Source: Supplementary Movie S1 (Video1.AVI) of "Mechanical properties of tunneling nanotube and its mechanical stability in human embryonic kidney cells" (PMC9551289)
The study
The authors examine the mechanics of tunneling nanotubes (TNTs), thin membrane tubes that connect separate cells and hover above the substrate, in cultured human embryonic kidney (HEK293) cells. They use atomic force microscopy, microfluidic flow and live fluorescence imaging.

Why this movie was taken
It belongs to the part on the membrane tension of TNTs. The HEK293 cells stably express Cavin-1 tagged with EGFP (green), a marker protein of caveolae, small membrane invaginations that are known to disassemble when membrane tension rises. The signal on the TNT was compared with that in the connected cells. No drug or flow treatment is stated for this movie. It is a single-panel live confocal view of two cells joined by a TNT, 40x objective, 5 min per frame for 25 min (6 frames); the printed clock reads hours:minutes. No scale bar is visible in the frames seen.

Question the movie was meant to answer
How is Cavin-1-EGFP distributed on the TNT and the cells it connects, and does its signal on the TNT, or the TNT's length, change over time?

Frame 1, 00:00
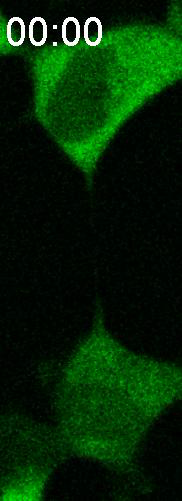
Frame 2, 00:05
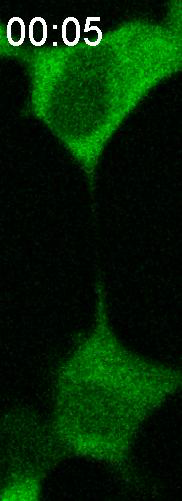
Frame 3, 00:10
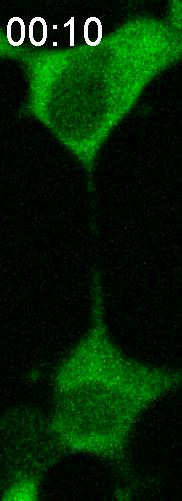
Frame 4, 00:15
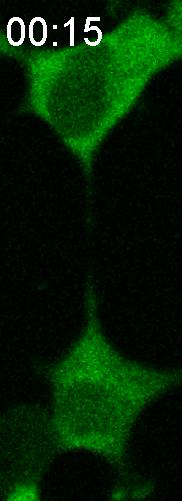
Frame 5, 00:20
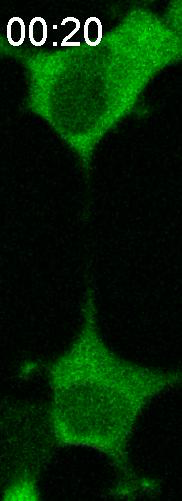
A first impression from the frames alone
The tube gains Cavin-1 while it lengthens. Seen: mid-tube Cavin-1 starts near background, is followed further along the tube at 00:10 and 00:15, dips at 00:20, and reaches most of the tube at 00:25, while the upper cone draws back and the cone-to-cone distance grows. Established: raised membrane tension disassembles caveolae and releases cavin to the cytosol. Inference: simple stretching of a closed tube should thin it and lower the signal per length, so the opposite trend suggests that cytoplasm or membrane enters from the cells, or that cone is converted into tube. Released cytosolic cavin could even raise tube signal as tension rises, so brightness may not read tension in one direction. The tube settling into the optical section is the main rival.

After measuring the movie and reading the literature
One nanotube brightens; its paper says tubes dim
In the one nanotube filmed here, most of the tube becomes several times brighter for a caveola protein over 25 minutes, although the paper cites this movie for dimming, but a change of focus or more cytoplasm in the tube could each explain it and nothing here measures tension.

This rests on one nanotube in one movie. The decisive tests, a z-stack and a membrane or cytosol marker, cannot be run on it, so only the brightening is shown; its cause is untested.

Two HEK293 cells carrying Cavin-1-EGFP are joined by a tube that is nearly invisible at first. Over the middle 60% the signal goes 1.7, 5.8, 8.2, 7.5, 6.0, 11.4 grey levels, with off-tube controls varying by less than 0.5. A width-insensitive integral rises from 12 to 90, and an added synthetic tube is recovered. Background and a dim neighbour fall, so gain is not the cause. But at the exact centre, where the paper measures, only the last of six frames is clearly raised.

The lengthening is weak. The gap between broad cones grows 8-11%, between thin cones not at all, and both nuclear regions move upward by similar amounts. Tube signal is not significantly tied to gap; it follows the brightness of the lower cell (r 0.92, six frames). The premise that a closed tube is being stretched is not established.

The best explanation, at about 45%, is that more of the tube enters the optical section: the lower cell brightens, shrinks in area and shows its nucleus better. Close behind, at 40%, is more cytoplasm in the tube: the reporter looks diffuse, signal grows first near the cones, and the tube looks wider when brighter. That width evidence argues against simple focusing but is weak, since a wide faint tube placed in the first frame was read as narrow in one of eight trials. Tension-driven cavin release is established elsewhere, but nothing here reads tension.

The source paper makes this worth a note. It says Cavin-1 falls as a TNT lengthens, with Fig 2B and this movie cited, and labels the movie as the Fig 2B tube. Fig 2B shows a fall by about half, and by eye its cells do not match the movie in any orientation. The supplied movie therefore does not show the described decrease, and may be of another pair. One tube does not overturn the paper's correlation across 14 tubes, whose points average over 25 minutes.

Video2 has no Cavin-1 channel, so repetition is untestable. The nearest opened paper is the source itself; seven searches found no printed rise of Cavin-1 on a nanotube. What remains new is a small, solid discrepancy with an open and quite possibly ordinary cause.

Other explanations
1. More cytoplasm in the tube, i.e. wider calibre or cone drawn into tube, about 40%. FOR: green is diffuse in both cells with no clear rim or puncta, so brightness should follow cytoplasmic volume (inference); signal rises first near both cones; tube looks wider when brighter. AGAINST: width in frame 1 is poorly measured; cone loss in fixed rows (71,000 to 19,000) is mostly the cone moving out of those rows, not mass transfer; tube signal does not follow gap change. Cannot be separated from focus.
2. Tube wobble or a bundle of tubes, about 5%. FOR: broad, broken profile. AGAINST: motion alone would not raise the integral.
3. Tension-released cavin entering the tube, about 3%. FOR: release on membrane stretch is published. AGAINST: no tension readout and almost no cell separation.
4. Cavin or caveolae enriched relative to membrane, about 3%. FOR: direction. AGAINST: no membrane reference, no lasting puncta.
5. Noise, gain or repeated frames, below 4%. AGAINST: control lines, injection, falling background, uncorrelated noise.

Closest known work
Nearest: PMC9551289 (source, opened): same cells, reporter and imaging; reports lower Cavin-1 in longer and elongating TNTs. What is left as new: one supplied tube in which most of the length brightens, and that this movie does not look like the figure it is said to show.
PMC3903133 (opened, passages): hypo-osmotic stretch releases cavin1 complexes into cytosol in MDCK cells; no nanotubes.
PMC9168624 (opened, passages): mild osmotic stress moves eGFP-cavin-1 from membrane to cytosol and nucleus; no nanotubes.
PMC11035862, PMC10711657, PMC13578904 (not opened, abstracts in searches): TNT or nanotube structure, actin and force; no cavin in the abstracts.
Seven searches returned no report of Cavin-1 rising on a TNT; full texts were not searched.

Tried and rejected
Exact-centre measurement as the paper does it: flat for 5 frames, up only in the last. Width as a test of focus against calibre: suggestive only; injected wide tube mistaken for narrow in 1 of 8. Tube signal against gap: not significant. Thin-cone length: no growth. Mass balance of cone and tube: spoiled by cone movement and by an empty-region offset up to about 4,000. Otsu nuclear outlines leaked in the lower cell. Phase correlation gave near-zero axial motion and disagreed with template tracking. Small-box RFI denominators were unstable, 44-83, replaced by whole-cell means. Peaks on the tube could not be tracked between frames.

